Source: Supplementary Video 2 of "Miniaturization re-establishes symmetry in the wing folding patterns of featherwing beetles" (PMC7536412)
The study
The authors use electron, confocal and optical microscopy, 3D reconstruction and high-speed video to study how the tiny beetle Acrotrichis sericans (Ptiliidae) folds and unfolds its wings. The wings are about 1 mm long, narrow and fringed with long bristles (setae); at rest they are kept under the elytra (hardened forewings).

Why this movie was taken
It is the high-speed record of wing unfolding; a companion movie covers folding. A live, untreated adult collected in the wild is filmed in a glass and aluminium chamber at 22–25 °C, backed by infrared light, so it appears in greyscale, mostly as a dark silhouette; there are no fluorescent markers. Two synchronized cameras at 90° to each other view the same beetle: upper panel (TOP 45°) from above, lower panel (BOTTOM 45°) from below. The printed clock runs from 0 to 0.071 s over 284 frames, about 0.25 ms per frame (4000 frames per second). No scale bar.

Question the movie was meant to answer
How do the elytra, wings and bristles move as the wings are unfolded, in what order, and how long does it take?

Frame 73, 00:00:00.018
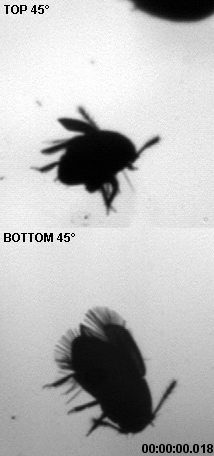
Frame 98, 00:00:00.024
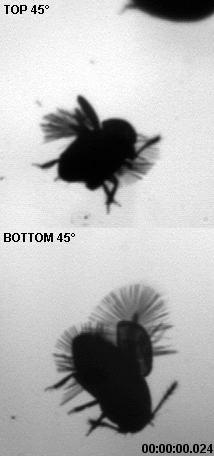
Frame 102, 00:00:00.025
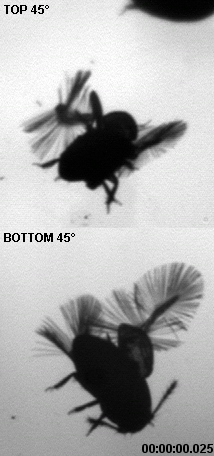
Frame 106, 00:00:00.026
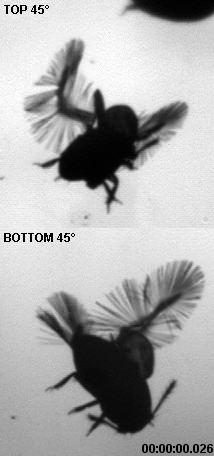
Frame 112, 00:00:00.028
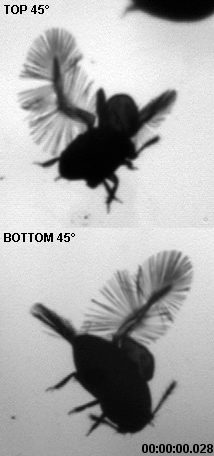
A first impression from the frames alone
The freed wing stays folded for about 8 ms, then extends within about 4 ms. Seen: the elytron springs clear at 14.5-15.5 ms and the wing separates from it, but the wing remains a narrow packet that loosens only slightly until about 23 ms. It then splays and lengthens by 28 ms. Inference: if stored elastic energy held only by the elytron drove unfolding, the blade should start opening when the elytron lifts. The delay suggests a second trigger, such as a muscle swing of the wing base, a latch or friction between folded parts, or a pressure rise. This refines the notes, which treat recoil as the main driver without addressing the delay. The hidden wing base means slow early opening under the body outline cannot be excluded.

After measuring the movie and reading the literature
Beetle wings unfold slowly, then snap open
In one filmed take-off of this tiny beetle, both folded hindwings stayed packed for about 9 ms after a wing cover visibly lifted and then opened in about 2-4 ms, which fits the slow-then-fast unfolding the authors already describe, with the cause of the delay untested.

The cause of the delay could not be tested: that needs muscle recordings, lifted elytra on dead beetles, or repeats. What follows is one unfolding event in one beetle, two wings.

When this 1-mm-winged beetle raises its wing covers, do the hindwings spring open at once? They do not. The near elytron begins its fast lift at 14.5-14.75 ms and a gap to the packed wing is plain by 15.5 ms. In both wings the visible area then stays flat until frame 93-95, about 23-23.5 ms, at every threshold tried. From there the near wing takes about 4 ms to reach nine tenths of its final area and the far wing about 2 ms. No spliced frames were seen.

The word 'freed' needs care. The elytron has made only about 28 of 103 degrees of its projected swing by 16 ms and goes on rising in steps. The packet slowly turns forward, and in the lower view bristle fans emerge early and grow about 1.7-fold during the wait, though this may partly be uncovering. So the wing is not motionless.

Does the rising elytron set the pace? I expected so, and the measurement went against it. While the elytron stepped at 2.7 degrees per frame (frames 78-84), the packet kept its 0.33. It sped up later, to 0.8 and then 2.5 degrees per frame at 93-95, as the elytron slowed. Their speeds correlate at only 0.18. The last elytral step overlaps the burst but begins 1-3 frames after it.

The best account is therefore a swing of the wing base after unlocking, with elastic recoil straightening the blade. That supports one of the first reader's suggestions. It remains inference: angles are projections, the packet includes bristles, and early opening could mimic turning. Late-snapping folds and layer friction remain possible. Hooking on the abdomen is unlikely because a gap is visible, and a pressure rise is unlikely on the paper's anatomy.

The source paper already reports the pattern in words: the wings protrude 'gradually and relatively slowly', the final phase is 'more rapid', and raised elytra let them unfold 'like a released spring'. It also names muscles that move the wing forward. Its four figures plot no unfolding time course. Staged opening is described in a rhinoceros beetle, and a lag after elytral lift in a stag beetle. What is left is a number and a mismatch of speeds in a single animal, not proof of a second trigger.

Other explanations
1. Continuing elytral lift paces or clears the wing. For: elytron still rising, last step overlaps the burst. Against: blade onset precedes that step by 1-3 frames; packet ignores the f78-84 step. About 17%.
2. Folds that snap late (bistable curved blade). For: resilin at folds, wavy sections and 'carpenter tape' in the paper, sudden onset, flat plateau. Against: nothing direct; fold angles are hidden. About 15%.
3. Friction or hooking. For: denticles and abdominal patches exist (Fig 4). Against: the packet stands off the abdomen with a visible gap, so abdominal hooking is unlikely; layer friction untestable. About 10%.
4. Projection alone. For: near packet is edge-on in the upper view. Against: burst in both cameras and both wings, within 1-2 frames at onset. About 5%.
5. Pressure rise in veins. Against: no pulsating organs, one short basal vein cavity. About 3%.

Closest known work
Nearest: PMC7536412 (source, opened): the same slow-then-fast unfolding in the same movie. Left as new: only a measured lag (about 9 ms), rise time and the mismatch of packet and elytral speed, in one beetle.
PMC11727282 (opened), Allomyrina: elytra turn about 45 deg in 0.028 s while wings start to extend with tips folded; elytra go on to 112 deg over 0.142 s; flapping then opens the tips in 0.133 s. Same staged order; larger, slower, completed by flapping.
PMC4013611 (opened), Dorcus: elytron raised at 0.62 s, both high by 0.82 s, unfolding begins at 1.17 s. Same lag, far slower, argued hydraulic.
PMC4979654 (opened), Cybister: staged hydraulic unfolding.
PMC8810381 (opened), Paratuposa: passages read concern elytra in flight, not unfolding.
Phan et al. 2024 (Nature, passive wing deployment) was seen only as a citation; not found in search, not read.

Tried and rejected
My first reading, that continuing elytral lift paces the wing, was weakened by a check and is now a rival. Whole-frame silhouette area mixes elytron and wing; replaced by regional counts. Elytron edge tracking fails after f105 and was not used there. The body-top column of a check jumps as bristles darken; not used. The lower-view radial plot gave no elbow angle, so fold angles were never measured. Splices rejected. Movie S1 shows folding only. Hydraulic trigger judged unlikely on the paper's anatomy.

